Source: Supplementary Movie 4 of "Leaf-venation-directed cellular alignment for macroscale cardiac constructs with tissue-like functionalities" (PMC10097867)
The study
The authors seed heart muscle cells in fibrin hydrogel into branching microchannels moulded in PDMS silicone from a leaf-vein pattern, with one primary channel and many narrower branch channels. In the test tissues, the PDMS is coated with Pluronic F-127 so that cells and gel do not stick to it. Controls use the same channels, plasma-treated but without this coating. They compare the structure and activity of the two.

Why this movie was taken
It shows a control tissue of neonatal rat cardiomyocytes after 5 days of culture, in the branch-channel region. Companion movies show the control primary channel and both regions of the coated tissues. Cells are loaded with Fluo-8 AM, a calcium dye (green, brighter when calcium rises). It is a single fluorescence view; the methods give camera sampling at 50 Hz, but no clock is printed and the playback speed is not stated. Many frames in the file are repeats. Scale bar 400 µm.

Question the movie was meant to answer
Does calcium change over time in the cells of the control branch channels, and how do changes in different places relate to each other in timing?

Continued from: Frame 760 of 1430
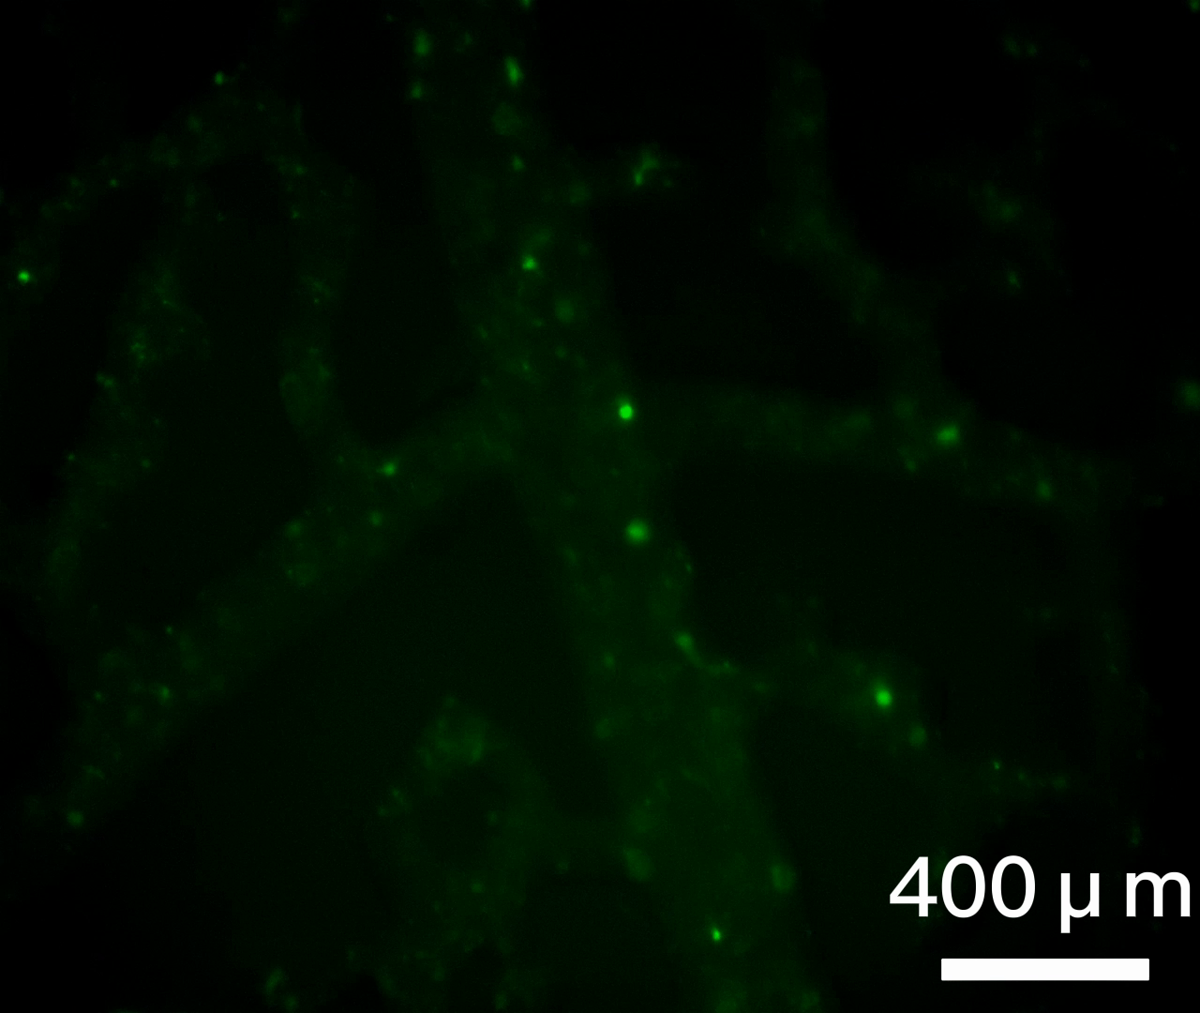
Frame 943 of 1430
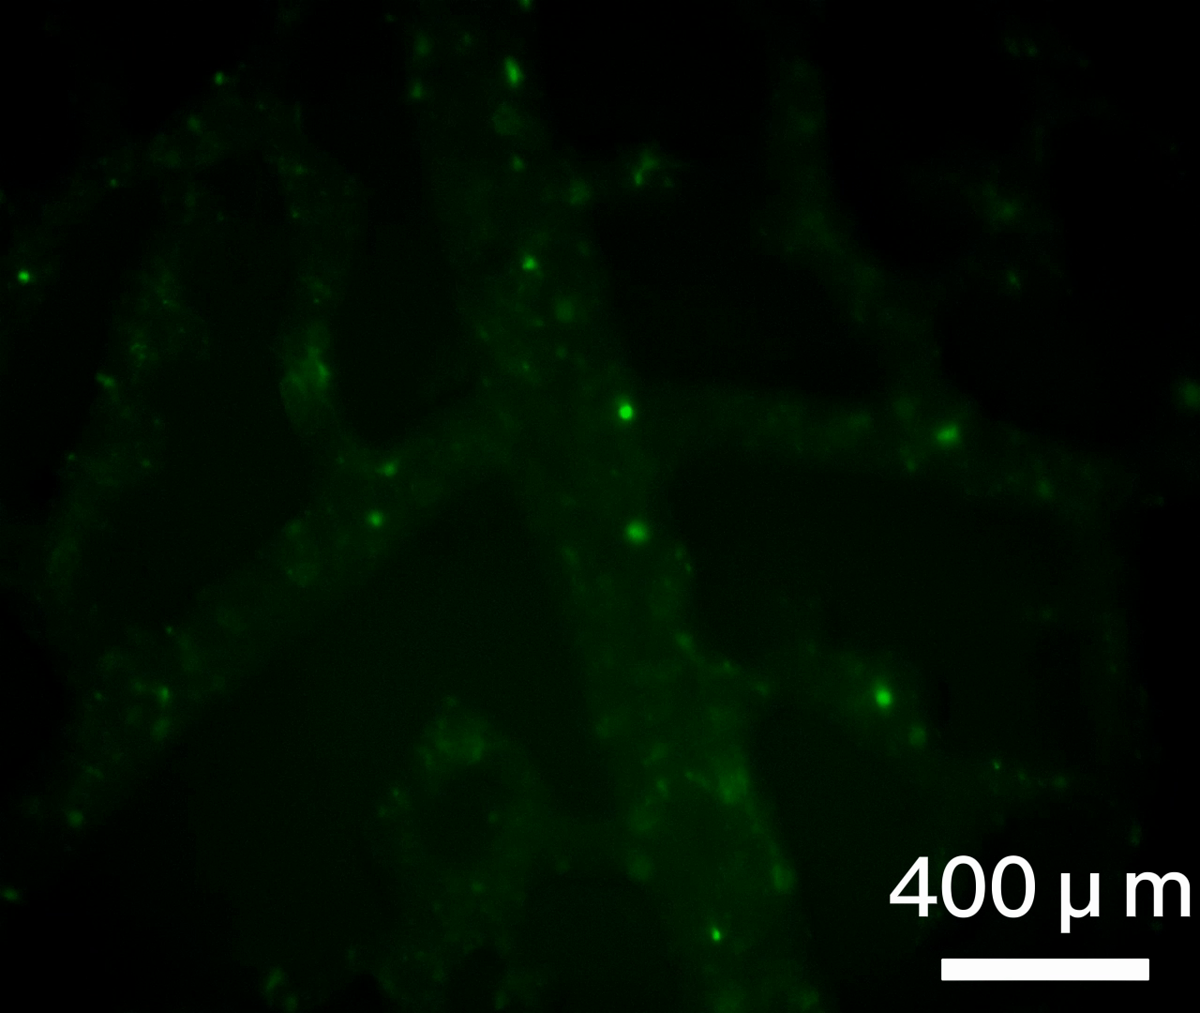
The islands that fired together earlier now fall out of step, which supports separate pacing. The top of the looped branch fires early, just after the far-end group of the oblique branch, and both lose most of their Fluo-8 signal before mid-interval. As they recover, the lower-right island fires, and the outer-left island follows later, its cells brightening almost together along the branch. The loop and outer-left islands matched last time, so their separation now makes that match look like chance. Sharp, shared rises within each island still fit local coupling.

The oblique branch again runs from the far end to a cell just inward, then much later to a cell near the patch's junction and the narrow-branch patch itself. This repeats the reversed order, but if local pacers have similar periods, either apparent direction can arise by choosing a different starting point.

Near the end, one cell toward the lower central group's right margin rises first and the group then fires along both margins within a few images, so that cell may have triggered this beat. The slender cells are clearing by the last image while the leading cell stays high. The wall-hugging cell remains low, so any coupling between them is unreliable.

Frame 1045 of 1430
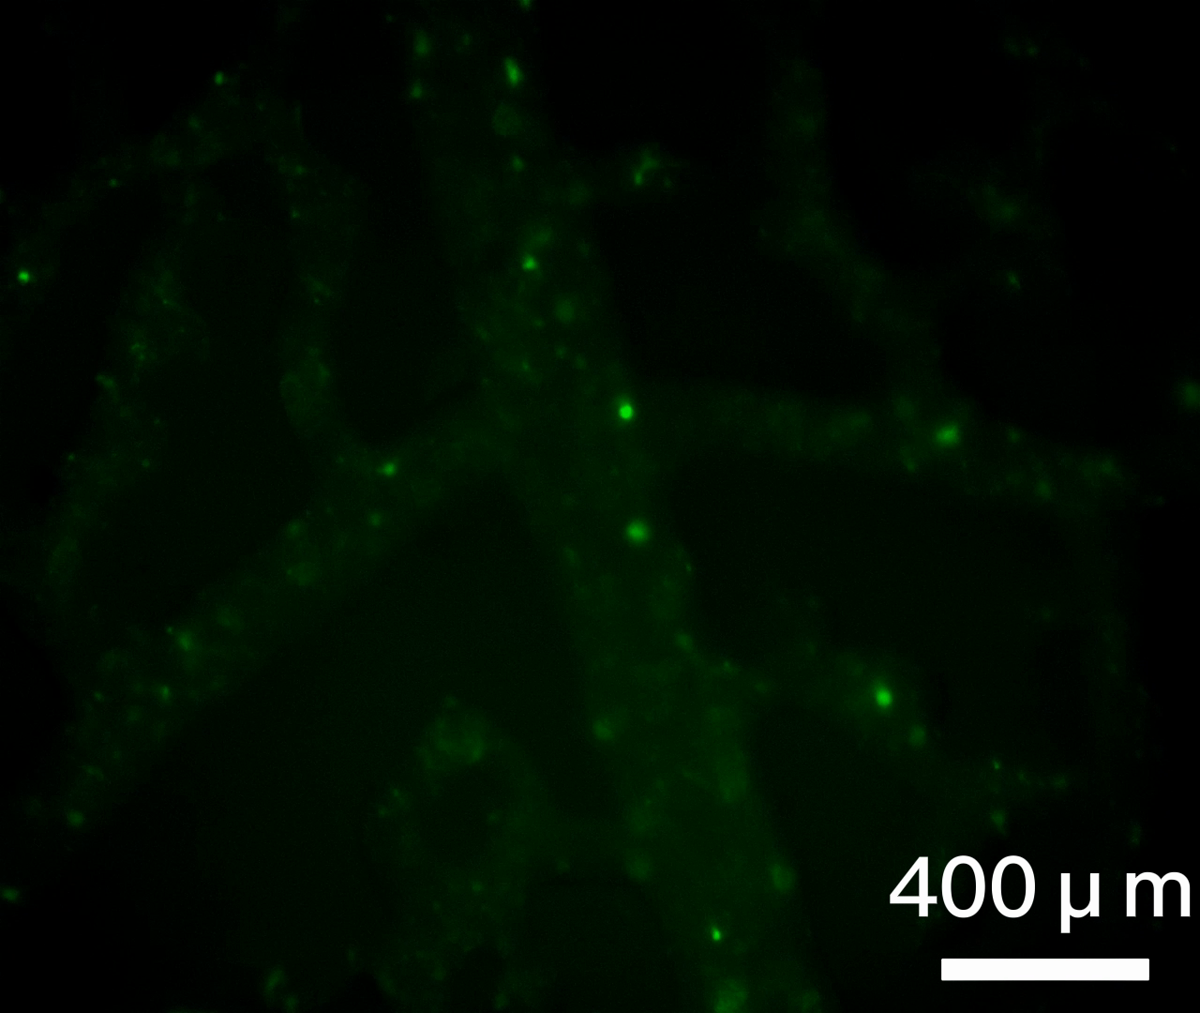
The wall-hugging cell and the lower-right island fire one after the other while the lower central group finishes recovering. The group's slender cells clear early; the single cell near the right margin that led their beat stays high past mid-interval, a much longer transient than its neighbours'. The wall-hugging cell and its process brighten, and the island's haze of cells follows about four images later. The same cell-then-island order, at much the same lag, has appeared twice before, so triggering through the process is a little more plausible. Still, the wall-hugging cell has often fired without an island response, and the lag is long for gap-junction conduction, so drifting pacers fit at least as well.

The narrow-branch patch peaks early and clears calcium within a few images. Its close neighbour fades alongside it and the partner more slowly, as before. By the end, cells in the middle to lower oblique branch brighten modestly, restoring the patch-then-branch order without settling its direction.

Late single cells also rise on the lower central channel's left margin and at its bottom, and a small group does so toward the right-hand branch's outer end. The tissue still has no shared beat.

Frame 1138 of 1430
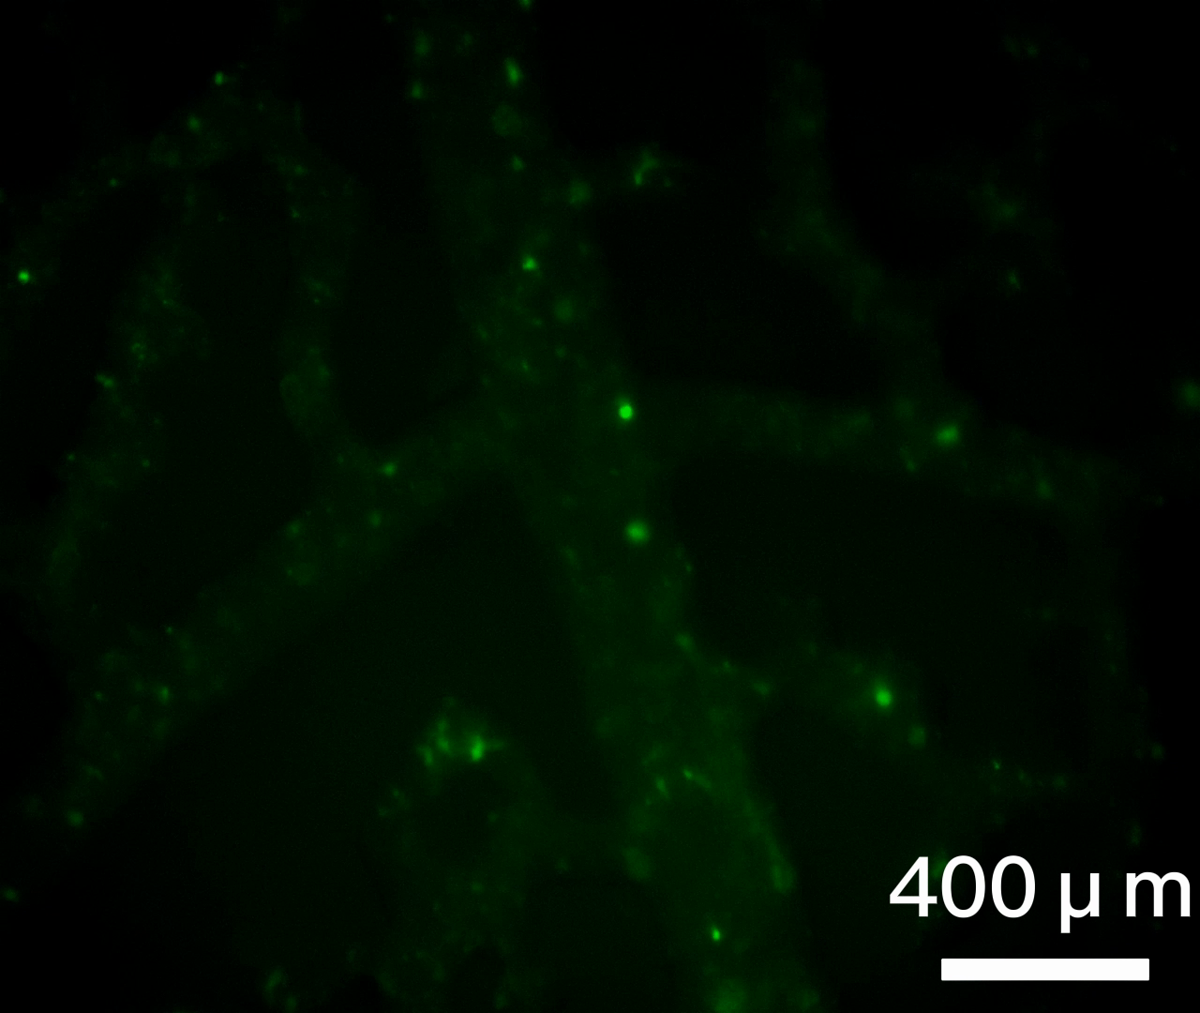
The islands of cardiomyocytes fire one after another, and the pairings keep changing, as expected of separate pacemakers drifting in phase. The far-end group of the oblique branch fires first, completing the patch, mid-branch, far-end order again. As it clears calcium, the outer-left island lights up along its length and is mostly down a few images later. The top of the looped branch follows, now well after both the far-end group and the outer-left island, each of which has matched it before. Its order with the outer-left island is also reversed since their last firing.

At the end, slender cells along both margins of the lower central channel brighten together while the loop is still high. The central group led the loop earlier, and the short channel between them stays dim, so conduction between them remains unlikely.

The wall-hugging cell and its process fire at full strength early in the interval, but the lower-right island does not follow, weakening the idea that the process triggers that island. The side-branch mouth cell rises at about the same time, and a lone upper-left cell slightly later.

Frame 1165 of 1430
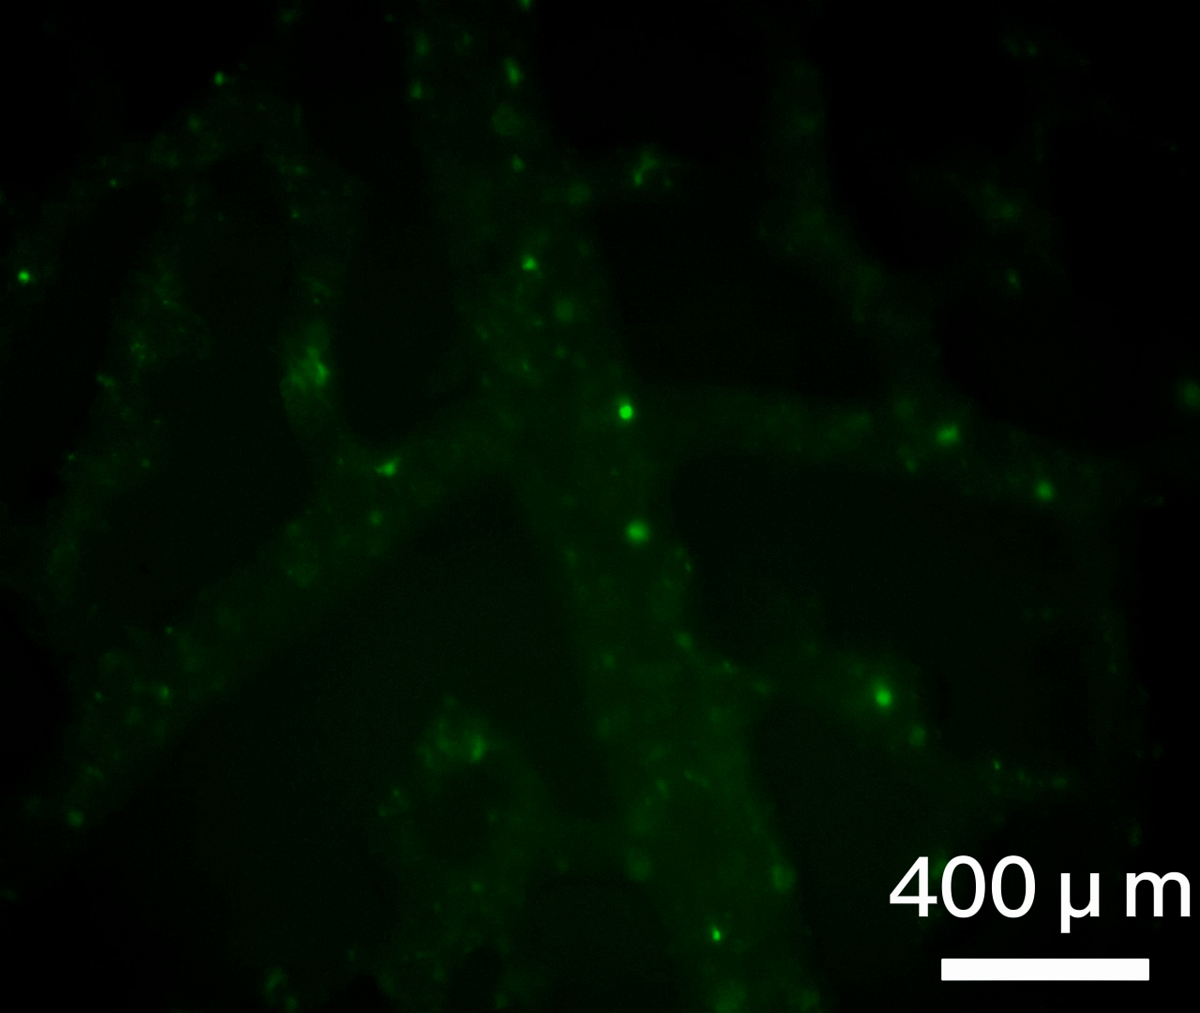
The narrow-branch patch fires again, and its partner at the oblique-branch junction brightens about one image later, as at every earlier firing of the patch despite uneven gaps between them. That fixed, short lag favours a selective local link over chance. Nearby oblique-branch cells barely change, so the link, whether through gap junctions or mechanical pull, does not reach every neighbour. No wave is visible in the gap between the two.

Meanwhile the looped-branch cluster and lower central group lose Fluo-8 signal gradually over most of the interval. That contrast with the patch's abrupt rise fits fast calcium release followed by slower clearance by SERCA and sodium-calcium exchange. The patch fires as these islands recover, again out of phase with them.

The wall-hugging, side-branch and upper-left cells also dim. A cell toward the outer end of the right-hand branch rises early and stays elevated, well before the patch. Its bright neighbour flashes at about the same time but has kept its own much faster rhythm throughout, with no such match at the cell's earlier firings, so each probably paces itself.

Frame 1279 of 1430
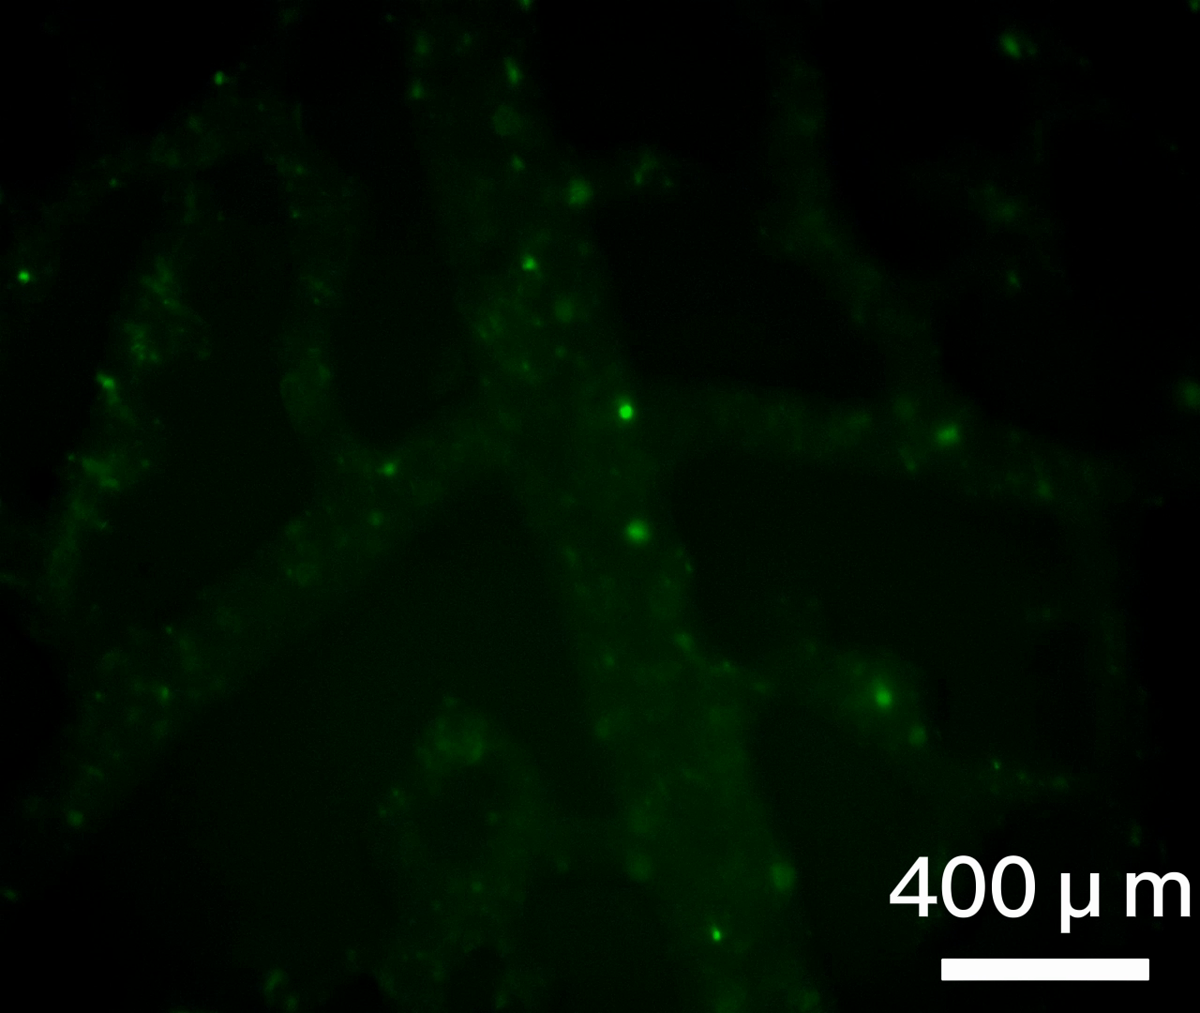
The wall-hugging cell and the lower-right island fire in sequence again. The cell and its process brighten early, and the haze of island cells follows about three images later, stays raised for a few images, then falls. This is the fourth time the order has appeared, at a similar lag, so a delayed link through the process or adherent gel regains some support. It must fail on some beats, though, since the island did not follow the cell's last, equally strong transient, and drifting pacers remain possible. The lower central group stays low. The bright round cell inside the island, steady for most of the movie, is now losing Fluo-8 signal progressively, which fits loss of dye from a failing cell better than a beat.

The narrow-branch patch clears calcium within a few images and its partner again more slowly, suggesting the two recover differently even if they share a trigger. The outer-left island then fires abruptly along its length at the end, long after the patch and with the loop still low. The side-branch mouth cell rises with it, but no wave joins them. A cell in the upper-right branches fires earlier and stays bright.

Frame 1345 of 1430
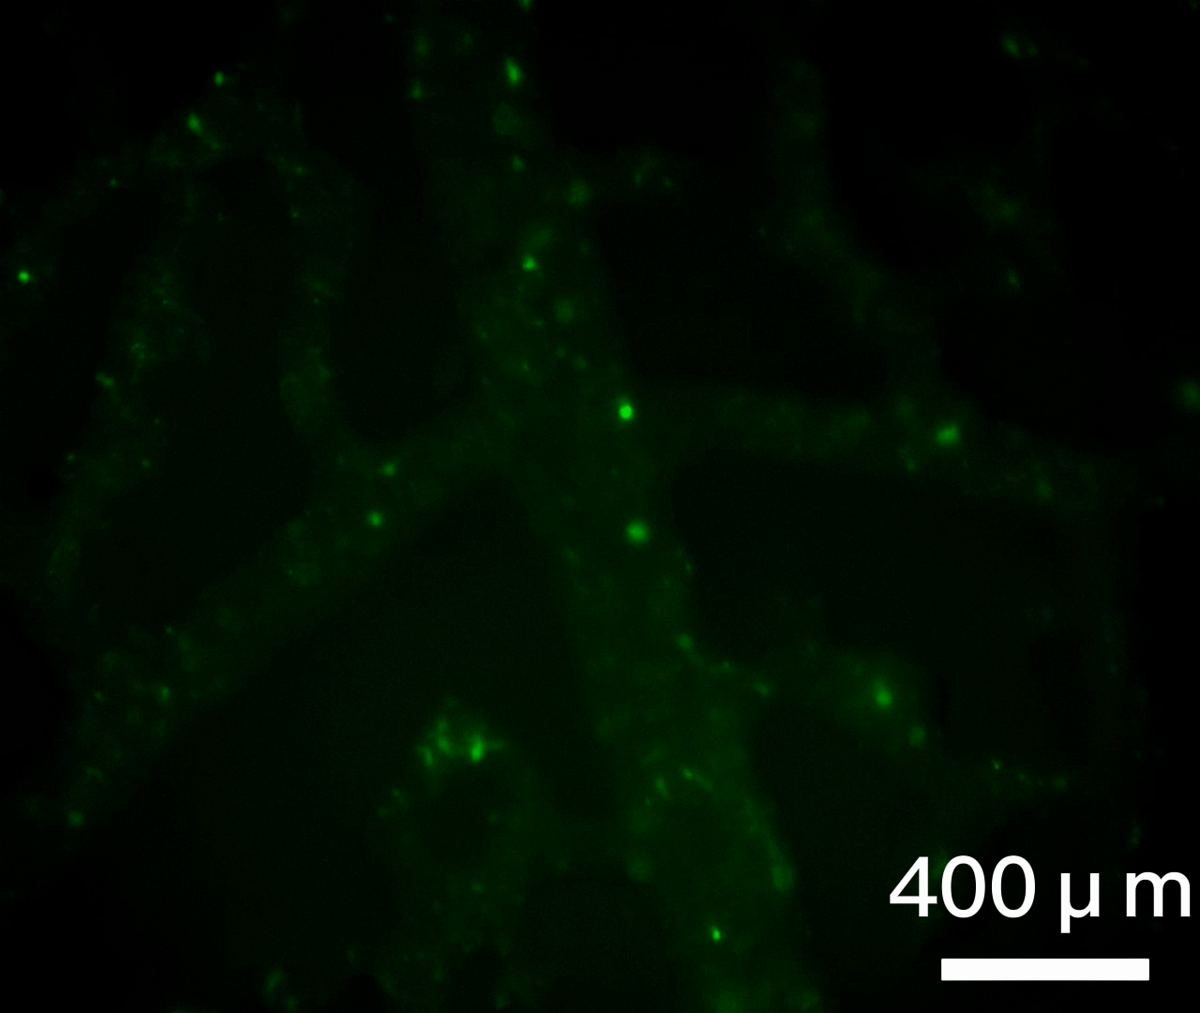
The same sequence of islands repeats: outer-left first, then the top of the looped branch, then the lower central group. The outer-left cells lose most of their raised Fluo-8 signal early. The loop cluster starts rising near the end and is brighter one sampled image later, when slender cells along the central group's margins also light up. The loop led the central group last time too, so a delayed link gains a little support. However, the channel between them stays dim and the central group led earlier, so local pacers with similar periods explain this at least as well.

The wall-hugging cell and its process fire again early, with no clear response from the lower-right island, so any link there fails on some beats. The partner's close neighbour on the oblique branch fires around mid-interval and stays raised while the partner fades and the patch is quiet, again showing independence at short range. An upper-left cell near the arch brightens as the loop starts, but the side-branch cell recovers: still no shared beat.

